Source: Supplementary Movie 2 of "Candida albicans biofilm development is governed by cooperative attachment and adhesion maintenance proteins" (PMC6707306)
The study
The authors pump medium through a flow chamber at a shear force approximating saliva flow (0.8 dynes/cm2) and film C. albicans on the chamber surface for about 18 h, comparing wild type with strains lacking putative adhesins or regulators.

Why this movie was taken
It shows the Δ/Δals1/3 strain, lacking both ALS1 and ALS3, two cell-surface adhesin genes with overlapping function. Single panel, transmitted-light dark field: no fluorescent marker; cells appear bright on black, and summed brightness serves as the biomass measure. Flow runs right to left. For the first 2 h the medium carries cells (1×10^6 per ml; one image every 2 min); after 2 h it is cell-free (one image every 15 min), so the frame interval changes. Slide at 23 °C, cell flask at 37 °C. The clock (hours) is printed top left; usable frames run from 0.67 to 17.75 h. Scale bar 50 µm.

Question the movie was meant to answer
Without Als1 and Als3, how do cells arrive on, stay on, leave and grow on the surface under flow over time?

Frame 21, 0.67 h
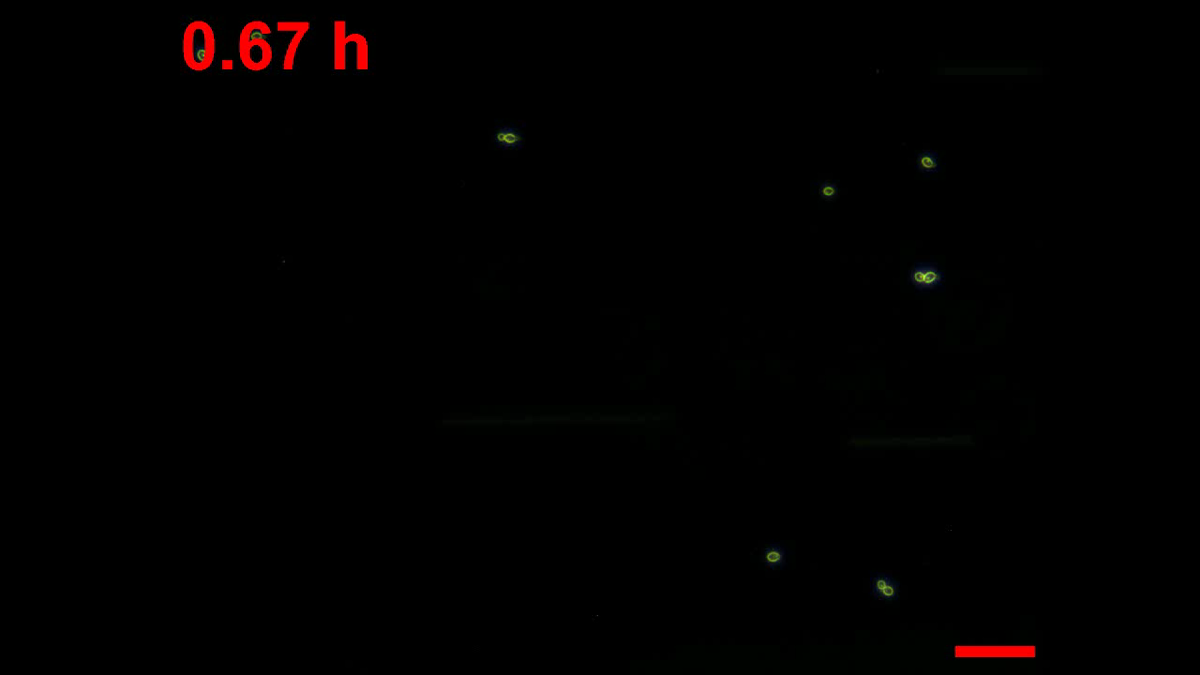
Candida albicans yeast are seeding a bare surface under flow, and adhesion at this stage depends on how well each cell wall resists drag. The wall is a chitin-glucan scaffold coated with mannoproteins. From other work, Als1 and Als3 are wall-anchored adhesins whose N-terminal domains bind peptides and host or cell-surface ligands, and an amyloid-forming segment lets Als1 cluster and join cell to cell (PMC6786869). ALS3 is switched on mainly with hyphal growth, so losing both genes may matter more as germ tubes and hyphae form than at first contact. In a normal biofilm, attached yeast bud or form hyphae, and the entangled filaments hold further cells. The movie tests which of these steps (arrival, retention, growth, detachment) survive without Als1 and Als3, while other wall proteins and nonspecific forces remain.

At 0.67 h, with cells still being supplied, only about eight single cells or mother-bud pairs are in sharp focus on or near the surface. They are oval, wall-outlined yeast with no clear germ tubes. Several carry a bud, probably begun before arrival. Faint streaks along the flow axis are probably cells passing during the exposure, so supply continues while few cells are held. One frame cannot show how firmly they are attached. The paper's wild-type movie holds about forty sites at the same clock time, so early capture is sparse here, although one field per strain cannot exclude a difference in the cells supplied.

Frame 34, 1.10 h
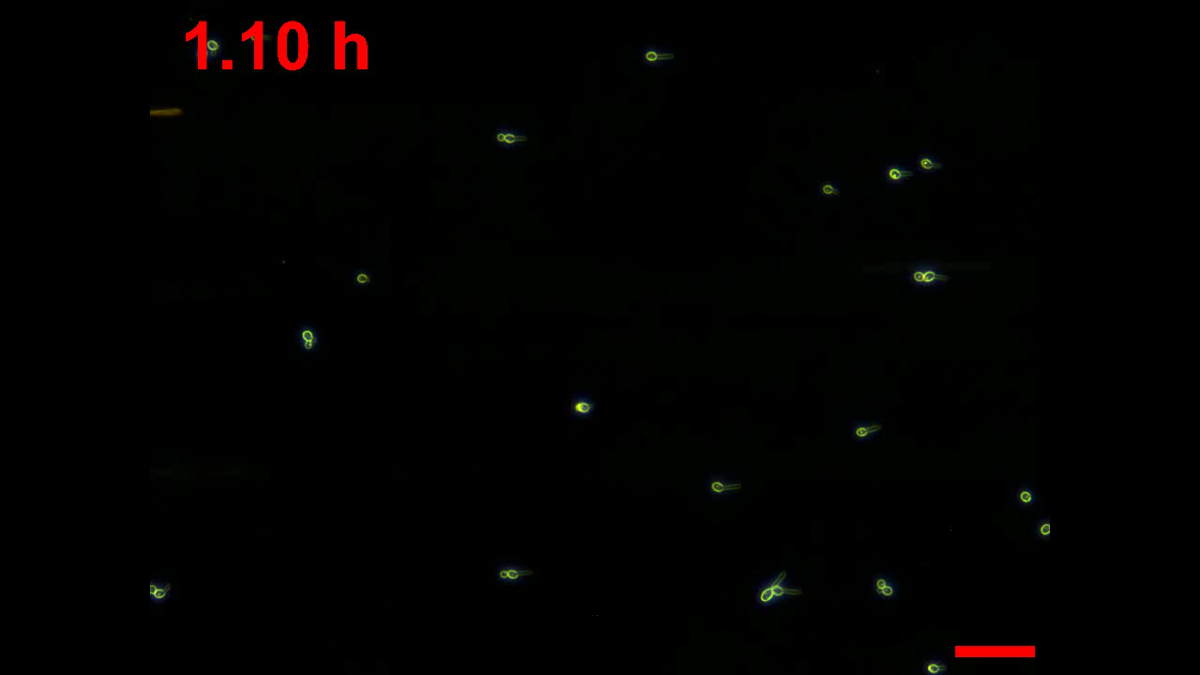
The Δ/Δals1/3 cells still capture a foothold and start hyphae without Als1 or Als3. Occupancy roughly doubles, from about eight cells or mother-bud pairs to 18 or 19, mostly through scattered new arrivals. Several carry a germ tube when first seen, so they probably germinated in the 37 °C flask. Yeast already seated also extend tubes in place, about 5 µm in 26 min for two mother-bud pairs, so polarised growth continues on the 23 °C slide.

Most tubes point upstream. In those two pairs the tube emerges on the upstream side while the yeast bodies stay within about 1 µm, so drag did not swing them round: the body is held there, and growth itself runs into the flow. In newcomers that land with a tube, the tube may instead be the tether with the body trailing behind it, probably using other hyphal wall proteins or nonspecific contact.

Retention is incomplete: one single yeast vanishes between 0.93 and 0.97 h as a two-tube cluster lands beside it, perhaps dislodging or incorporating it, and another new arrival is gone within minutes. Most others hold.

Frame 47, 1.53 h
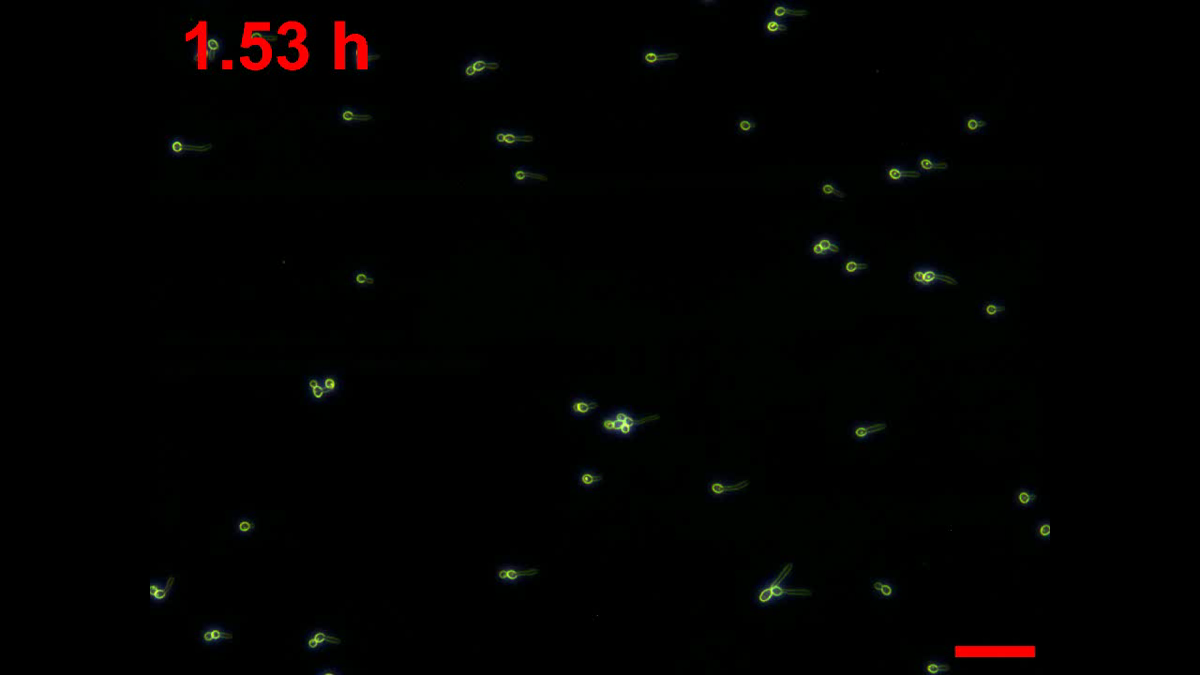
The Δ/Δals1/3 population accumulates faster: occupied sites roughly double again, from about 19 to the mid-30s, with only one whole-site loss clear. New captures account for the gain. Many newcomers already bear germ tubes, including one of almost 20 µm first seen at 1.43 h, so the 37 °C flask is probably supplying progressively more hyphal cells, whose other wall adhesins may improve capture.

Cell-cell contact also persists without Als1 and Als3. A tube-bearing mother-bud pair lands by 1.17 h and becomes a cluster of about five cells by 1.23 h, too fast for budding, so it caught passing cells. Late on, another yeast lodges against a second pair's tube.

Seated cells keep polarising: most established tubes lengthen 3–6 µm, and several nearly round yeast now push out short tubes.

Holding remains imperfect. A mother-bud pair lacking a long tube is gone by 1.17 h, and a three-cell group drops to two around 1.40 h, which hints that short-tubed cells are held less firmly, though these are few cases.

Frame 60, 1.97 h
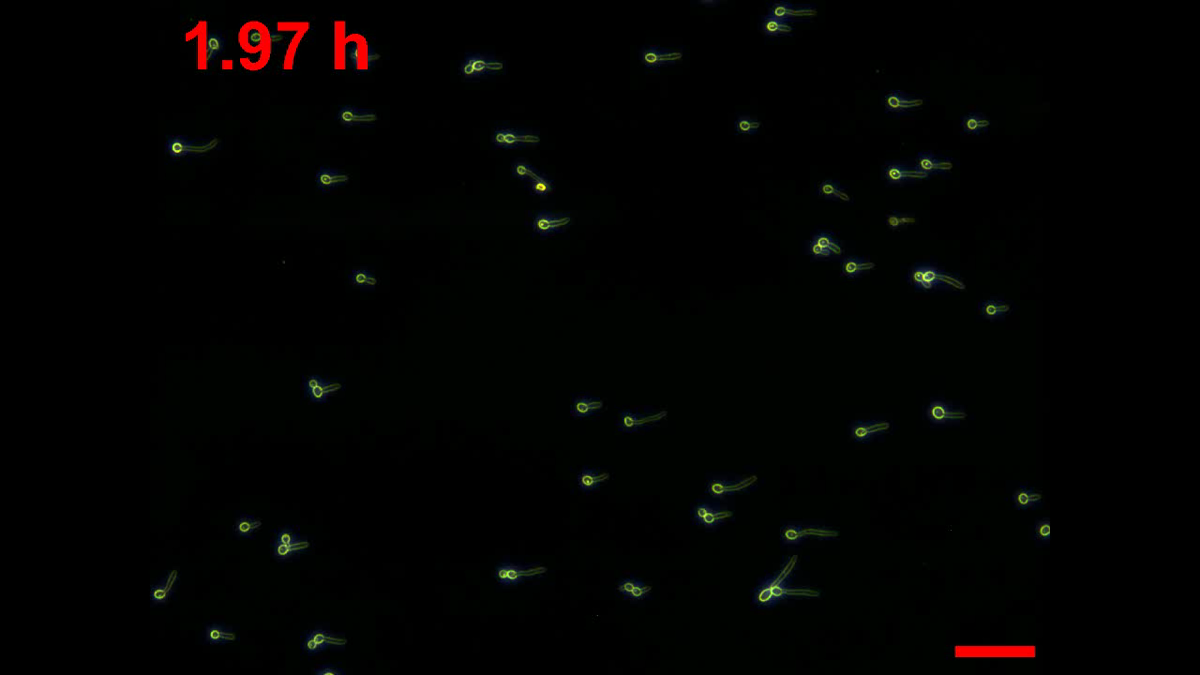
The Δ/Δals1/3 cells still attach and elongate, but their cell-cell junctions now prove weak. The roughly five-cell cluster is intact at 1.80 h, down to two cells at 1.83 h and one by 1.87 h. The survivor is the anchored, tube-bearing cell, so its hold on the surface outlasts its hold on neighbours. Several pairs and triplets likewise lose a trailing yeast. Loss of Als-mediated aggregation could explain this, but so could daughters separating after septum breakdown. Most of the losses fall in the same 2 min, between 1.80 and 1.83 h, so a brief surge in flow probably contributed.

Two mother-bud pairs with little or no visible tube vanish entirely in that same window, strengthening the earlier hint that short-tubed cells hold less firmly.

About nine new sites, nearly all bearing tubes, outnumber the whole-site losses, giving a modest net gain. Seated hyphae extend another 3–6 µm, so polarised growth continues steadily as the cell supply nears its end.

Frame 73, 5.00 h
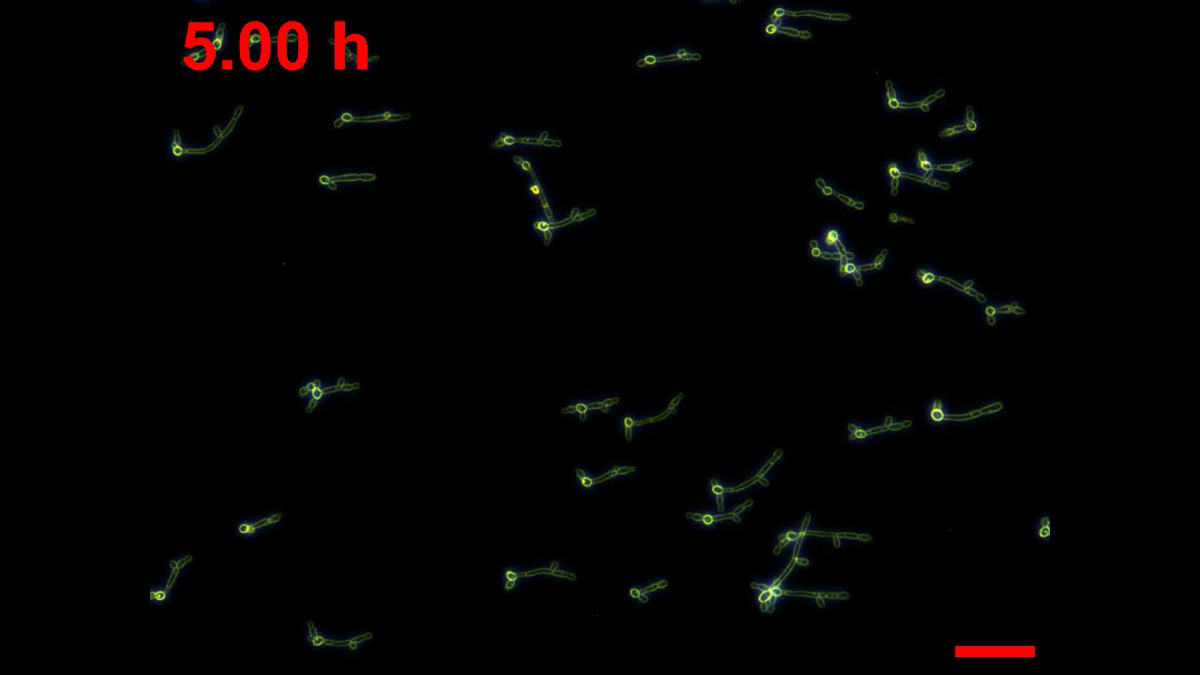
With the supply of cells over, the Δ/Δals1/3 population now changes only by growth and loss. Occupied sites fall from about 45 to 38, with most losses between 2.75 and 3.50 h and no whole-site loss evident after 4.00 h. Four of the seven lost sites were single, short-tubed cells, which fits weak holding, though a flow disturbance could explain the clustering. Several pairs again shed only their trailing yeast, two of them between 1.97 and 2.00 h, as the medium was switched.

The survivors keep growing. Many tubes gain roughly 10–25 µm over 3 h and become septate. Mother yeasts push out new processes by about 3.0 h, and lateral buds appear along the filaments, mostly by 4.5–5.0 h. The constricted, chain-like compartments suggest a shift toward pseudohyphal growth, probably because 23 °C no longer sustains the hyphal programme. One dim cell never extends and is probably dead.

Between 4.75 and 5.00 h, one cell swings its tube from upstream to downstream while its yeast body stays put, so here the body, not the tube, is the last tether.

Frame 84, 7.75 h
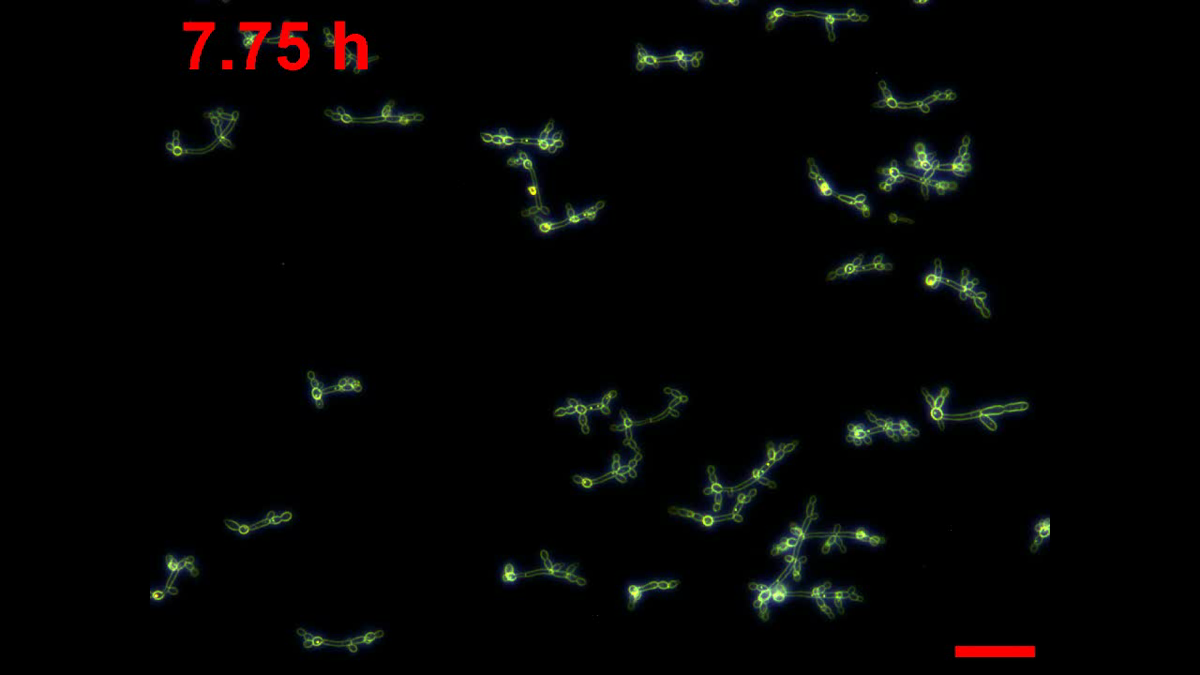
The Δ/Δals1/3 survivors now build biomass mostly by budding, and covered area rises by about three-quarters. Oval lateral and terminal buds multiply at septal junctions and mother yeasts, turning simple filaments into small tufts, the pseudohyphal or yeast-like growth suggested earlier. A few tips still elongate, one by roughly 15 µm.

Attachment still fails, which slows this growth without cancelling it. Three filamented neighbours or individuals leave between 5.00 and 5.25 h, among them the cell whose tube had just swung downstream, and three more between 6.50 and 6.75 h. Several had tubes of 20–30 µm or more, so short tubes alone do not explain weak holding, as I proposed earlier. A second cell pivots about its yeast, swinging its tube downstream by 6.25 h, and is gone at 6.75 h. Both pivoting cells thus left soon afterwards, consistent with a single remaining contact. Out-of-focus bright knobs on three other filaments also vanish between 6.50 and 6.75 h, perhaps buds shed or pushed flat; a flow surge could explain this synchrony.

The probably dead cell stays fixed, so holding does not require growth. Neighbouring tufts begin touching through branches, without visible recruitment of new cells.

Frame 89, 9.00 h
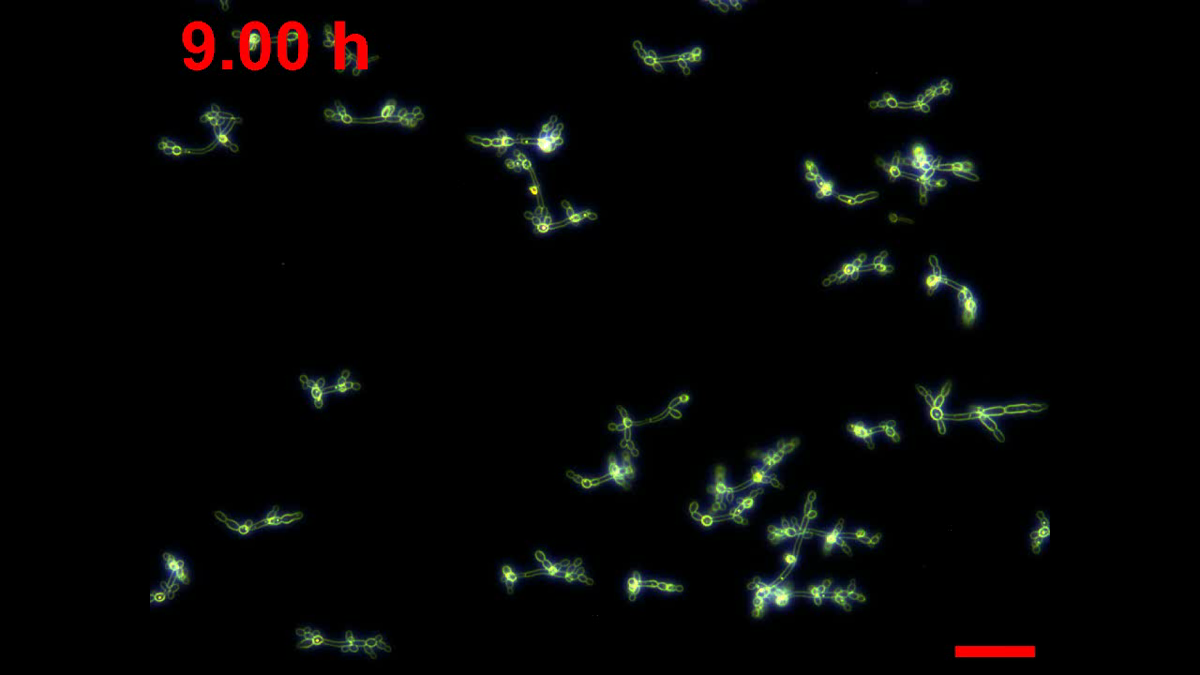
The Δ/Δals1/3 tufts keep budding and still gain about a fifth in covered area, but they shed many of the daughters they make. Between 7.75 and 8.00 h, one dense tuft drops to a few cells, and several branched filaments lose lateral or terminal buds while their founding cells and main filaments stay put. The breaks therefore fall mainly at mother-daughter junctions, as expected if separated daughters cannot re-adhere to kin or surface. Their synchrony again allows for a brief flow surge.

Whole colonies also still fail: a well-budded tuft leaves between 8.50 and 8.75 h despite lying almost against a neighbour, and a long filament leaves by 9.00 h. Close neighbours evidently offer little rescue.

The survivors regrow. One filament extends about 10 µm upstream as its side branches lengthen into septate chains. From 8.25 h, bud clusters on several tufts turn bright and blurred, so they are probably rising off the surface into the flow, where added drag could favour the next losses.

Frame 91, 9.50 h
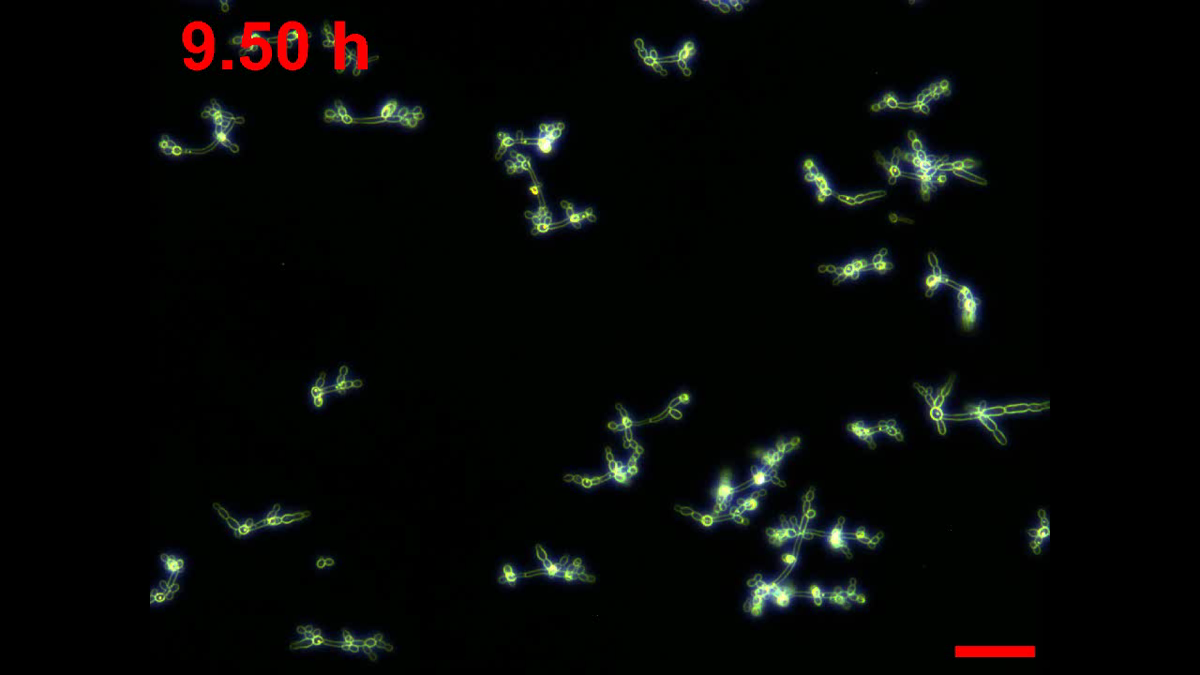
The Δ/Δals1/3 colonies keep budding, but drag still removes what they make, at the scale of both daughters and whole colonies. One short filament whose yeast end carried a raised, blurred bud cluster is even brighter there at 9.25 h and gone by 9.50 h, which fits the idea that growth into the flow precedes failure, though other tufts with raised buds stay put. Elsewhere a filament loses a downstream bud by 9.25 h, and another loses most of its downstream chain by 9.50 h while its founding cells hold.

A sharply focused yeast pair appears on bare surface at 9.50 h. Because the medium is now cell-free, it is probably shed progeny from upstream. In that frame alone the dark field between colonies is also hazier, as it was during cell supply, so a burst of shed cells may be drifting past, though a lighting change would look the same. My suggestion that separated daughters cannot re-adhere may therefore be too strong, but one frame cannot distinguish attachment from passing contact.

Survivors elongate slowly, one upstream tip by about 5 µm. Two neighbouring tufts now touch through lengthening bud chains, which need not mean they adhere.

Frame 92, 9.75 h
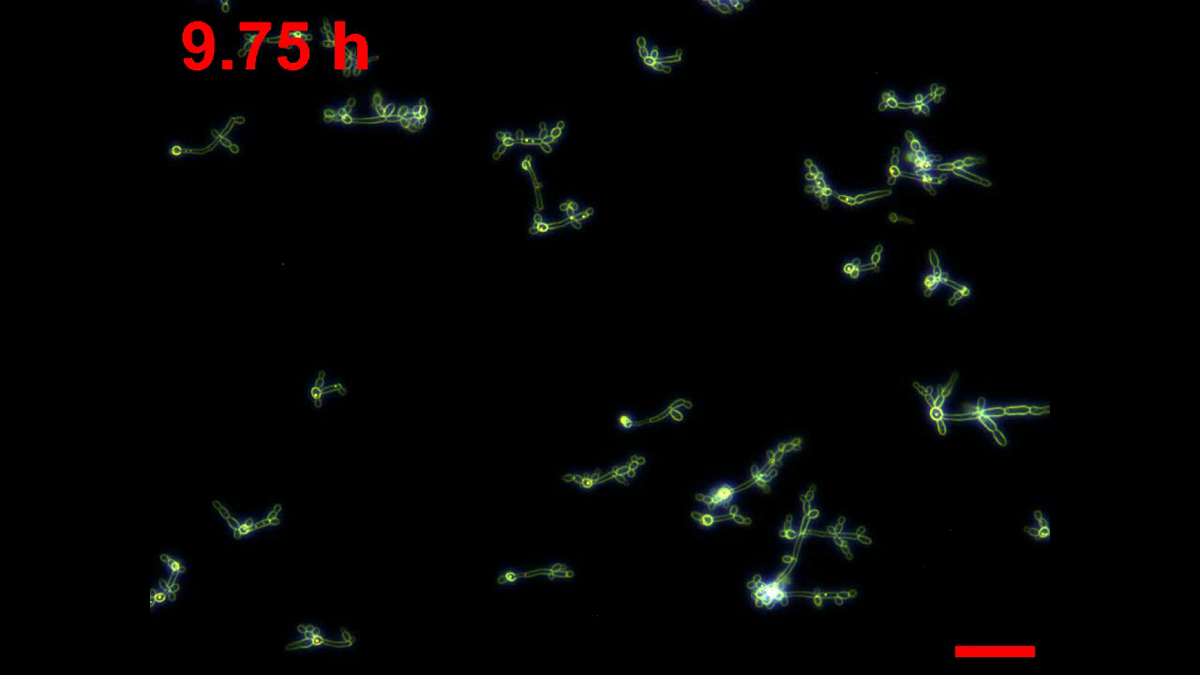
The Δ/Δals1/3 colonies undergo their broadest shedding yet, losing nearly a third of their covered area in 15 min, much of it oval progeny built over hours. Most tufts across the field are stripped of lateral and terminal bud clusters at both upstream and downstream ends, while founding yeasts and narrow primary filaments stay put. Such synchrony suggests a brief rise in drag acting on weak junctions. Elongated chains, notably in the upstream branched colony, survive largely intact. In other work, yeast daughters separate when septal chitin and glucan are digested, whereas filamentous cells suppress this step (PMC4398349), probably making oval buds easier to detach.

Most raised, blurred clusters disappear, supporting the idea that growth into the flow favours loss, although two dense tufts remain bright and raised. One small budded colony vanishes entirely, so whole-colony anchorage fails less often here than bud retention.

The yeast pair seen at 9.50 h is gone, so it shows at most brief contact, and my doubt about failed re-adhesion now has little support.

